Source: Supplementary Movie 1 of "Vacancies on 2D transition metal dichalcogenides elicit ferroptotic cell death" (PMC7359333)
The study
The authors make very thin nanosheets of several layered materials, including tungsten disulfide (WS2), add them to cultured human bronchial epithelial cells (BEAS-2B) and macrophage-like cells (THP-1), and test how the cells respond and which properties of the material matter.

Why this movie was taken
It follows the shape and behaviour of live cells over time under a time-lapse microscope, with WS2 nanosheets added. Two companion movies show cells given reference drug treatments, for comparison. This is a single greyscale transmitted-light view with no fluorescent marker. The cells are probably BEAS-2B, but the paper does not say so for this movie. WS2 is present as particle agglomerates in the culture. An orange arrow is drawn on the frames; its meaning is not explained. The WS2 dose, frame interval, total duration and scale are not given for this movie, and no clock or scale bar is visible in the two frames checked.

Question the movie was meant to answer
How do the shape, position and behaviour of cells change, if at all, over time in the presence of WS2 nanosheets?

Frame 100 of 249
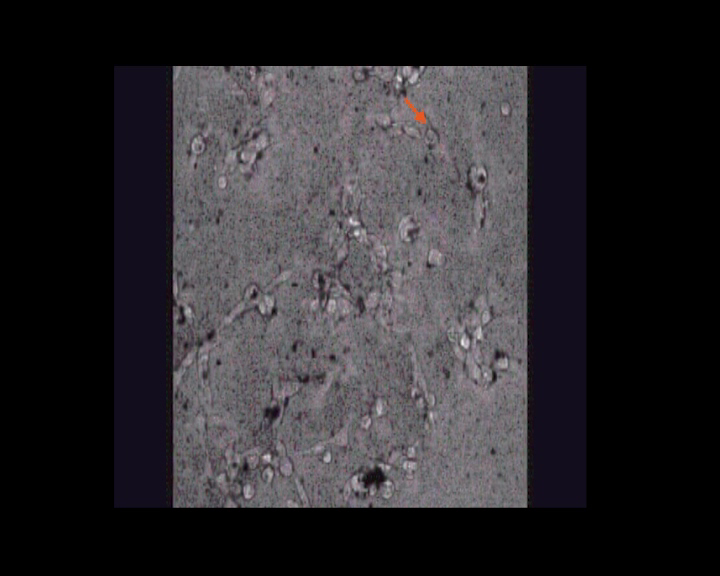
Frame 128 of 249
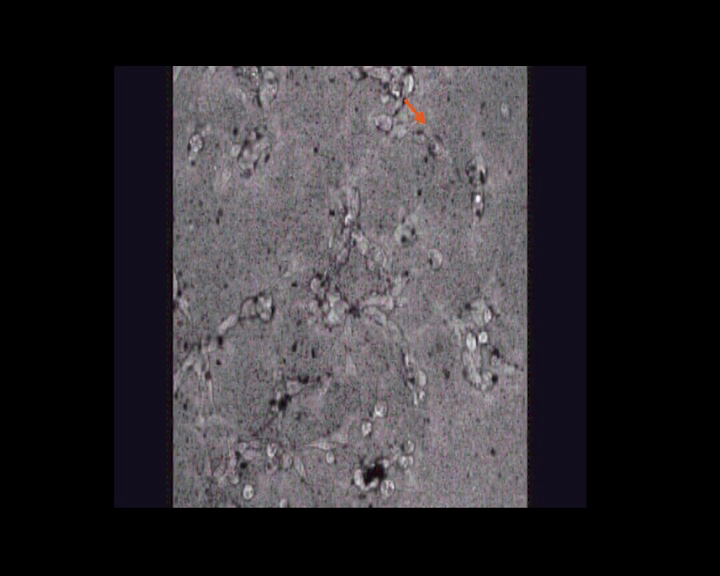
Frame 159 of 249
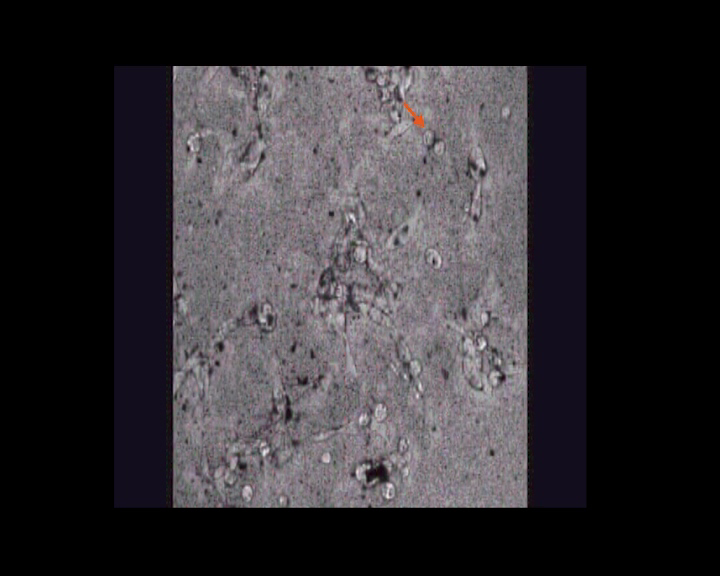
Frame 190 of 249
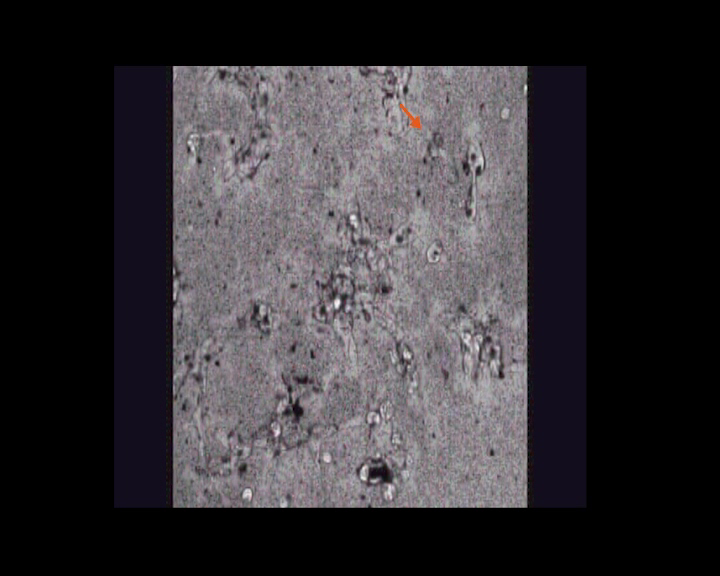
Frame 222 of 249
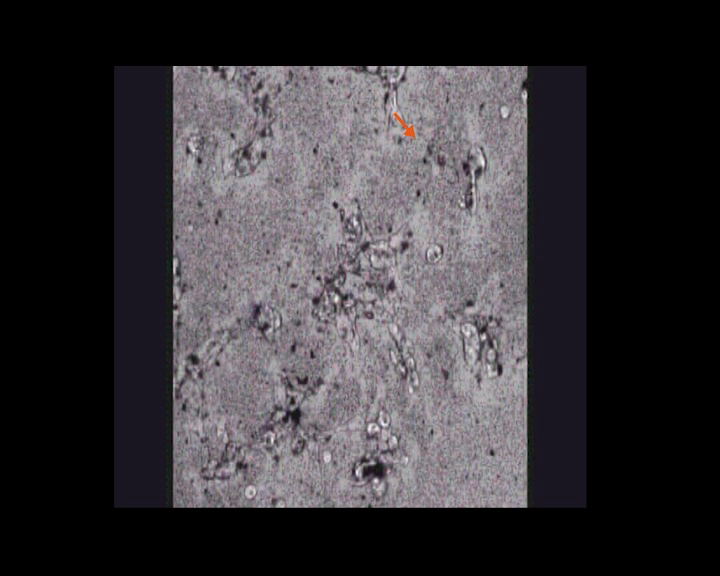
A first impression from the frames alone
Cells may sweep fine WS2 off the substrate, leaving unswept islands between the cords. Seen: the fine dark stipple is fairly even early on. Later, darker stippled patches remain in cell-free gaps, while ground beside cords and clusters looks paler and smoother. Small rods inside one dark patch hardly move throughout. Established: crawling cells can clear particle carpets, as in phagokinetic track assays. Inference: the culture may be harvesting a WS2 film, so the dose per cell would depend on territory swept and motility as well as on the nominal concentration. Alternatives are very thin lamellae making the pale zones, drifting contrast, or compression smoothing.

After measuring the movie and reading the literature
Settled WS2 shifts near cells; sweeping not shown
In one movie, fine tungsten disulfide grains build up over the dish and stay put in cell-free gaps, while grains and clumps next to cells often lose their original places; but the pale ground near cells never loses grains overall, so the dark patches cannot be called unswept islands.

First, what could not be tested. The sweeping claim needs a cell-free WS2 well, raw frames, a motility inhibitor and a marker for thin lamellae. None exists here. The one internal test available, speck density before and after, came out against it.

The stipple is real and belongs to the sample. It repeats between independent frame averages and shifts with the field at frames 140-142 while the border stays still. The two companion movies without WS2 have 1-3 specks per 1000 px and no rise, against 10 to 28 here. WS2 is the likely substance, not an identified one.

Specks increase mainly over frames 1-54, then nearly level off far from cells. This looks like settling, though compression and a contrast step at frame 37/38 distort counts. Specks then persist in cell-free gaps. The named islands hold their pattern no better than open ground.

Close to cells, material often loses its place. Of large deposits, 5 of 32 stayed in place when a cell came within 4 px, against 7 of 8 never approached within 15 px; but 9 of 17 with no detected cell within 8 px also left. Fine specks crossed by a body kept 9% (n=66) and 39% (n=54) of their contrast at 3-6 and 6-10 px, against 73% and 81% uncrossed. The short-range loss held in 5 of 5 window pairs. The 6-10 px loss reversed in one, and 34 specks followed after early crossings were kept about as well as uncrossed ones. The masks include clumps, so the crossing body was not always a cell. A few deposits are seen joining cells; uptake or dragging of fine grains was not seen.

Net sweeping is not shown. Ground that ends palest was poorer from the first frames, and its count rises (13, 22, 29, 35). Crossed and uncrossed ground change density alike, with wide intervals. Pale ground had more often been under a body mask, but that mask uses brightness. Fan-shaped aprons with raised brightest pixels suggest lamellae or halos contribute.

I favour settling on uneven ground plus local displacement (about 55%); net sweeping is about 15%. The idea is known: aggregates clear settled microparticles and single cells 'vacuum' gold (PMC5691206). The source paper reports cells gathering around agglomerates, and dose only as bulk uptake.

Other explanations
(a) Net sweeping of an existing carpet, the first reader's idea (about 15%). For: speck position loss near crossing bodies, loss of large deposits near cells, widening tone contrast, pale ground linked to earlier cover. Against: speck density does not fall in pale or vacated ground. Clearing offset by continued settling, or by noise and debris counted as specks, is not excluded.
(b) Thin lamellae or phase halo brightening the ground (about 20% as main cause). For: pale aprons are fan-shaped and attached to cells; in three aprons the brightest tenth reaches 1.22-1.25 against 1.08-1.12 in the round, oval and upper-right gaps; one pale fan kept its pattern well (0.78), as if material lay there unmoved. Against: 36 specks lost after a late crossing did not reappear (0.33-0.44), though whether lamellae had left is unknown.
(c) Contrast drift, focus or compression (about 10%). Real for counts, but does not by itself give persistence in gaps with loss beside crossing bodies. Cell-edge and debris texture within 3-6 px could lower apparent retention there.

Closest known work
Nearest opened: PMC5691206 (Beaune et al. 2017; keyword passages). Spreading cell aggregates clear settled microparticles, leave brighter ground inside an aureole of loaded cells, and uptake is calculated from cleared area. Same: adherent cells, settled particles, dose set by territory. Differs: beads laid down beforehand, spreading rather than contracting cells, clearing measured. Its introduction says single cells 'vacuum-clean' sedimented gold nanoparticles and leave particle-free trails, citing Yang et al. 2013 'Nanovacuums' (not opened). Left as new: only the material (WS2) and position loss beside cells in a settling, toxic culture; clearing itself is not shown here. Not opened, search openings only: PMC3012653 (ISDD), PMC5784555 (ISD3), PMC6208118, settling dose models. The phagokinetic track assay is established knowledge; searches gave no closer open paper, and a WS2/MoS2 search gave nothing.

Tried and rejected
Sensor noise as source of stipple: rejected. Link between speck loss and tone change more than 6 px from bodies: almost none, rho -0.02 to -0.08, which is against sweeping there. Retention by present tone (0.66 dark, 0.30 pale) set aside as partly circular. First survival test for medium deposits used a 7x7 minimum, letting neighbours stand in; it gave a weaker contrast (0.64-0.73 near vs 0.92-1.0 beyond 20 px at frames 174-181). Misplaced-position null -0.02. Early-cell mask at low threshold picked up shading, so its history results were discarded; they showed no clear density deficit either. No simulated-clearing control was run, and density intervals of about 0.7-1.4 (0.7-1.8 in one pair) would miss modest clearing.

